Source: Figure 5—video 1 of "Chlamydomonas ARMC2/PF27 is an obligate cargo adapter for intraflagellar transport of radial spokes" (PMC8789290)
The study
The authors use mutants, fluorescent tags and live TIRF imaging in the green alga Chlamydomonas reinhardtii to ask what ARMC2, an armadillo repeat protein, does in flagella and how it relates to intraflagellar transport (IFT), the motor-driven traffic of protein trains along flagella.

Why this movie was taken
To compare two flagella of different length on one cell. Cells were sheared to remove one of the two flagella, then allowed to regrow it (typically 5–10 min before mounting). The cell is a pf27 mutant expressing ARMC2-3xTAG, which carries the fluorescent protein NeonGreen (NG) plus HA and His tags. Left: bright field. Middle: TIRF, showing tagged ARMC2 as white signal, with a timer in seconds. Right: the corresponding kymogram, a still image plotting signal position against time. L marks the long flagellum, S the short one. Recorded at 10 fps; the timer runs from 0.0 to 21.4 s. Some frames are repeats. No scale bar is visible.

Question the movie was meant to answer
How does tagged ARMC2 behave in the long and the short flagellum of the same cell?

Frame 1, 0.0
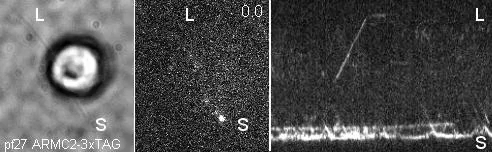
This Chlamydomonas cell lies with its two flagella stuck to the glass, pointing in opposite directions, so TIRF excites tagged protein in the flagella and leaves most of the cell body dark. Flagella make no protein of their own. IFT trains, moved by kinesin-2 to the tip and by dynein back to the base, bring in cargo from the cell body, and trains carry more tubulin into growing flagella, even when a non-growing one sits on the same cell (PMC4519115). From earlier work, pf27 mutants have paralysed flagella with radial spoke defects, so ARMC2 may help deliver spoke parts. Shearing off one flagellum leaves L at full length and S regrowing from the same cytoplasm, which tests whether ARMC2 loading is set for each flagellum separately.

At 0.0 s the two already differ: ARMC2-NG forms a bright spot at or near the tip of S, with fainter spots toward its base, while L is almost empty. The kymogram, which summarises the recording, shows one straight track in L running to the tip and pausing there, as expected for ARMC2 riding an anterograde train. S has two nearly flat distal bands, one at the tip and one just behind it, joined by several slanted tracks, suggesting repeated delivery and retention at the growing end. The tracks show transport, but not which cargo ARMC2 carries.

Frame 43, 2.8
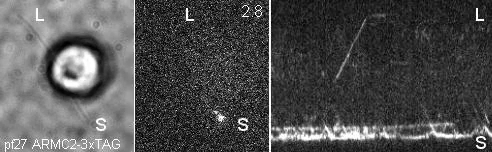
The regrowing flagellum holds ARMC2 throughout, while the long one contains only faint traces. In the first second, weak ARMC2-NG signal lies along L, near the cell body at 0.0–0.3 s and about midway out at 0.5–0.8 s, then fades. The shift between the two places is too abrupt for a train, so a few molecules are probably diffusing in L, although the signal is only a little above noise. A bright spot appears at 1.5–2.4 s at the level of L's tip, but it lies well to one side of the flagellum and does not move. It leaves no trace in the kymogram and is not ARMC2 visiting L.

In S, ARMC2 stays in the distal part and divides between the tip and a second spot just behind it, roughly 1 µm away if trains here move at a typical anterograde speed. The balance between the two fluctuates, but both keep their places, as in the kymogram's two nearly stationary bands. ARMC2 is probably held at two sites, though slight tilting in the TIRF field could also shift their brightness. Three seconds is too short for visible growth.

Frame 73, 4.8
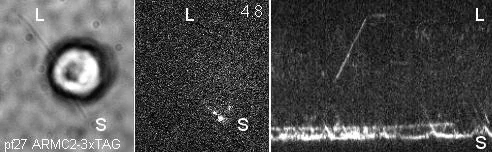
The regrowing flagellum now also holds ARMC2 further back, in a spot that pauses rather than moves. From 3.3 to 4.3 s an ARMC2-NG spot sits behind the other two, about twice as far from the tip as the first rear site, and it keeps its place for a full second. A train at typical anterograde speed would have covered about 2 µm and reached the tip in that time. ARMC2 is therefore probably on a stalled train or briefly bound to the flagellum; in earlier work, trains pause when the membrane glycoproteins they carry stick to the glass (PMC3679542). The rear site nearer the tip brightens at 3.8–3.9 s without any spot travelling to it, so no delivery is resolved here. At 4.5–4.8 s the furthest spot is no longer distinct, and ARMC2 is again split between the tip and the site just behind it, which supports retention at two places. A weak spot beside the flagellum at 4.3–4.8 s is off its axis, so I would not read it as IFT.

L, fed by the same cytoplasm, shows no clear ARMC2 spot.

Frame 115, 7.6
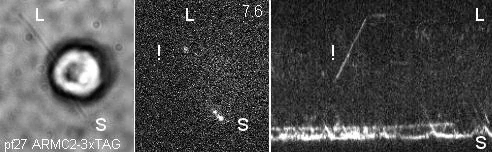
The long flagellum now takes in a load of ARMC2 that travels steadily outward. No clear spot is visible in L at 6.2 s, but from 6.4–6.5 s an ARMC2-NG spot sits along it and lies farther from the cell body in almost every frame to 7.6 s. The constant speed and single direction fit transport by an anterograde, kinesin-2-driven train rather than diffusion. Authors' marks pair the spot with the kymogram's L track, whose timing matches. The track's abrupt start probably marks where the flagellum enters the TIRF field, not where ARMC2 loads.

S keeps ARMC2 throughout and takes in at least two more loads. A spot is paused well behind the tip at 4.9–5.3 s, then moves outward and joins the distal signal by about 5.6 s. Another appears near the cell body at 5.9 s and moves outward to the tip region by about 7.2 s, at nearly the same speed as the load in L. The same motor therefore probably serves both flagella, and the difference lies in how often ARMC2 boards and how long it stays. One sparse load in L beside repeated loads in S supports separate control of ARMC2 entry or retention.

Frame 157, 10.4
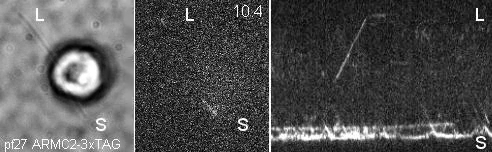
The load of ARMC2 in the long flagellum completes its trip and stops at the tip. The ARMC2-NG spot lies farther from the cell body at 8.1 s and again at 9.0 s. By 10.4 s only weak signal remains near the end of L. This fits the kymogram, where the straight, steady track ends in a flat, dimmer segment lasting about 2 s. The train has probably reached the end of its microtubule tracks, where in other studies anterograde trains are remodelled and cargo is released. No slanted return track follows, so ARMC2 may unload and then diffuse away, although bleaching is also possible. The bright spot at 9.0 s lies off L's axis and is not part of this transport.

S still holds ARMC2 distally, with signal trailing toward the base at 9.0 s and two spots at 9.5 s. The dim, shifted streak at 10.4 s need not mean loss, since the kymogram's bands continue; a slight movement in the TIRF field could weaken it.

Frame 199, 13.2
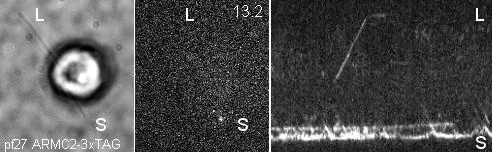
The long flagellum loses its ARMC2 while the short one keeps a dwindling amount. A faint ARMC2-NG speck remains fixed at the tip of L until about 11.1 s but is not distinguishable by 11.3 s, close to where the kymogram's flat segment ends. The load therefore stayed at the tip for only about 2 s, and no second anterograde track starts in L. In another recording from the same study, tagged ARMC2 likewise stayed at the tip for just under 2 s and then wandered back by diffusion, so release into the flagellum is a likely fate here, though bleaching is not excluded.

In S, ARMC2 is bright again at 10.9 s, so the dim streak at 10.4 s was not a lasting loss; a brief shift of the flagellum in the TIRF field remains likely. The signal behind the rear site at 10.5 s closes on the tip and becomes a compact tip spot by 11.2 s, matching a slanted kymogram track, so a load probably arrived, although the shift makes its path uncertain. From 11.3 to 11.8 s ARMC2 is again split between the tip and the site behind it. Both sites then weaken quite abruptly from 12.2 s, yet reappear in place at 12.7 and 13.2 s. Fluorescence over the cell body stays steady, so a general loss of focus is unlikely; bleaching or ARMC2 leaving without prompt replacement fits better. Some ARMC2 seems to be retained between arrivals.

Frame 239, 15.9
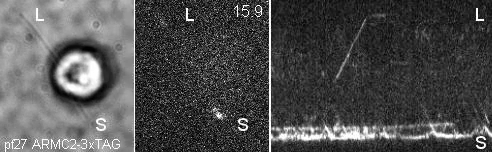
The regrowing flagellum takes in a fresh load of ARMC2, ending the lull in which its retained pool dwindled. Through 14.5 s ARMC2-NG sits mainly as a compact spot at the tip of S, with a weaker one just behind it. From 14.9 s a separate spot appears nearer the cell body, it lies closer to the tip in nearly every frame, and by 15.9 s it has largely merged with the distal signal, now broader and brighter than at 13.2 s. This steady outward movement matches a steep slanted track in the kymogram at about 15–16 s and has about the same speed as the load seen earlier in L, so it is a clear delivery to S by an anterograde train, driven by kinesin-2. The distal kymogram band brightens where the track joins it, suggesting that the load adds to the pool at the growing end.

L is not empty. Faint ARMC2 signal lies in its distal half from about 14.1 s, shows up briefly near the tip at 14.4–14.6 s, and then drifts slowly back toward the cell body until about 15.4 s. It moves at less than half the anterograde speed, and retrograde trains are faster still (PMC5662288), so a few ARMC2 molecules are probably diffusing in L rather than riding a train. No new train brings ARMC2 into L here, which again favours loading set separately for each flagellum.

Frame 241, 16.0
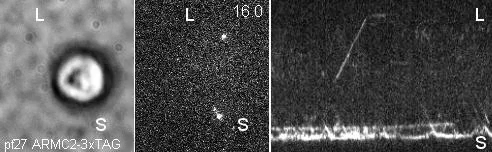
The new load of ARMC2 seems to have reached the end of the regrowing flagellum. Over only 0.1 s, the broad distal ARMC2-NG signal in S resolves into a bright, compact tip spot with a weaker one just behind it, toward the cell body. At typical anterograde speeds, a train covers only about 0.2 µm in this time, so the change is small and partly within the frame-to-frame flicker. It still fits the kymogram, where the slanted track meets the distal band at about this moment and both bands continue, supporting retention at two sites.

L again shows no clear ARMC2 spot. A bright spot near the edge of the cell body lies on neither flagellar axis and was absent at 15.9 s, so it cannot be read as a load entering L. The flagella fade from the bright-field view because of a focus change, not because the cell has withdrawn or shed them.

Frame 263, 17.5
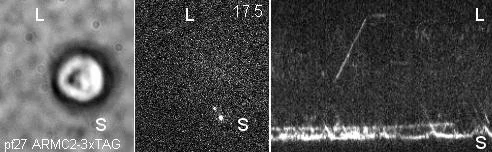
The regrowing flagellum holds on to its newly delivered ARMC2 rather than sending it straight back. From 16.3 to 17.5 s, the tip of S keeps a compact ARMC2-NG spot, and a weaker spot recurs at the same site just behind it, clearest from 17.0 s. Over 1.5 s, a train at typical IFT speeds would cover several micrometres, so these spots are not riding moving trains. The kymogram agrees, with two nearly flat bands at these times, so ARMC2 has probably come off its train or stayed with one stalled near the tip. An extra spot nearer the cell body at 16.3 s cannot be followed outward, so I would not count it as another delivery.

L stays without a clear ARMC2 spot. The off-axis spot near the cell body is gone by 16.3 s without leaving a track in L, which confirms that it was not a load entering that flagellum.

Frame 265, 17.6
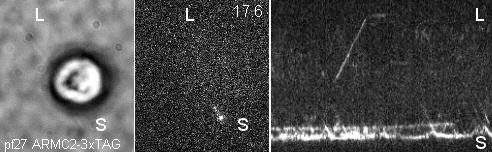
The regrowing flagellum still holds ARMC2 at its two distal sites, with no resolved delivery or departure. Over this 0.1 s, the ARMC2-NG spots at the tip of S and just behind it stay in place but look dimmer, with faint signal between them. That dimming is within the frame-to-frame flicker, so it does not show that ARMC2 has left, and the signal between the spots cannot be read as transport from one to the other.

The site behind the tip may nevertheless be near the end of its hold, because its kymogram band stops at about this time while the tip band continues. A sharp stop would fit the bleaching or release of the last few tagged molecules there, whereas tilting of the whole flagellum should affect both bands. One frame cannot separate bleaching from release.

L still shows no clear ARMC2 spot.

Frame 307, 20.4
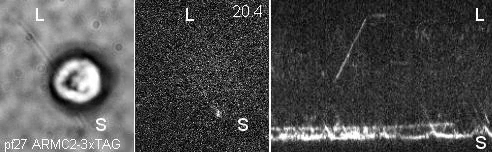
The regrowing flagellum loses ARMC2 from the site behind its tip, then its tip pool runs down. At 18.1 s ARMC2-NG is bright and compact at the tip of S, but the rear spot seen at 17.6 s is not distinguishable then or through 19.5 s. This supports the sharp end of the kymogram's rear band as bleaching or release rather than tilt, since the tip stayed bright as the rear spot went. From 18.5 s the tip spot is much weaker, and the kymogram band thins too, as expected if few tagged molecules remain without resupply.

By 19.9 s faint signal trails toward the cell body, and at 20.4 s the spot is broader and centred slightly baseward. New slanted kymogram tracks near this time make a fresh anterograde load plausible, but retrograde departure or a small shift of the flagellum is not excluded. L, still attached in bright field, shows no clear ARMC2 spot.

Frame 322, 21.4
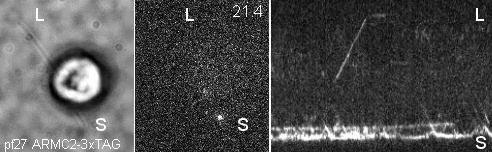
The regrowing flagellum takes in another ARMC2 load, so supply resumes after its tip pool had run down. In S, a faint ARMC2-NG signal behind the distal spot at 20.5–20.7 s becomes a distinct spot nearer the cell body at 20.9 s. It lies closer to the tip at 21.1 s, and by 21.2–21.4 s only a compact, brighter tip spot remains. This steady outward movement fits an anterograde train and a steep slanted track at the end of the kymogram. It favours delivery over the retrograde departure I left open at 20.4 s, although a slight shift of the flagellum may still explain the baseward tip signal then. Another weak signal near the base of S at 21.4 s may be a further load, but the recording ends before it can be followed.

L shows no clear ARMC2 spot. Over 21 s, it received one well-resolved load while S received several and retained ARMC2 distally. In this cell, that supports ARMC2 loading being regulated separately for each flagellum, probably according to length or growth state.

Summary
IFT carries ARMC2 from one shared cytoplasm into two flagella of unequal length, and the regrowing one receives and holds far more. At 0.0 s ARMC2-NG already marks the distal part of S, while L is nearly empty. L takes in one clear load: the spot moves steadily outward from about 6.4 to 9.2 s, as expected for a kinesin-2-driven train, stays at the tip for about 2 s and is gone by 11.3 s, with no return track. Otherwise L shows only faint signal, at 0.0–0.8 and 14.1–15.4 s, that moves unlike a train and is probably diffusing ARMC2. S keeps ARMC2 at its tip and, until about 17.9 s, at a second site just behind it. Loads reach S at about 5.3–5.6 and 5.9–7.2 s, and probably at 10.5–11.2 s. Its pool weakens from 12.2 s, then a load arrives at 14.9–16.0 s. The rear site is lost by 17.9 s, the tip weakens, and another load arrives at 20.5–21.2 s. Moving loads travel at about the same speed in S and L. Loss between arrivals could be release or bleaching. Growth itself is too slow to see in 21 s.

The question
Tagged ARMC2 moves by anterograde IFT in both flagella, but it enters the long one rarely and the short one repeatedly, and signal persists longer in the short one. The evidence is L at 6.4–11.1 s, S at 5.9–7.2, 14.9–16.0 and 20.5–21.2 s, persistent distal signal in S, and the kymogram. The movie answers the descriptive question clearly for this cell, and a second long-short cell from the same study, regrowing without protein synthesis, shows the same bias: dense traffic in S and a few tracks in L. Tubulin is also sent preferentially into the growing flagellum of such cells (PMC4519115). The movie only partly supports length- or growth-dependent loading, because events are few and length and regrowth change together. It does not show which cargo ARMC2 carries; a role in delivering radial spoke parts comes from other work.

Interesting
1. S holds ARMC2 at two sites, and the rear band ends sharply near 17.9 s while the tip band continues. ARMC2 also pauses further back at 3.3–4.3 and 4.9–5.3 s, the second time moving on to the distal signal. ARMC2 may dock where new axoneme is being assembled, or sit on a stalled train. The sites are fairly certain, their nature is not. Two-colour imaging with an IFT protein and a radial spoke protein, plus step-bleaching analysis, would help.

2. ARMC2 stays about 2 s at the tip of L but much longer in S. Growing tips may retain it, or repeated arrivals may renew the pool. Confidence is low, with one event in L. Bleaching S and timing single new arrivals, in wild-type and pf27 backgrounds, would separate these.

3. Deliveries to S look uneven, with a lull from about 11 to 15 s. Trains may often leave without ARMC2, or chance may explain it. Confidence is low. Long recordings with labelled IFT trains would show what fraction carry ARMC2 as S regrows.

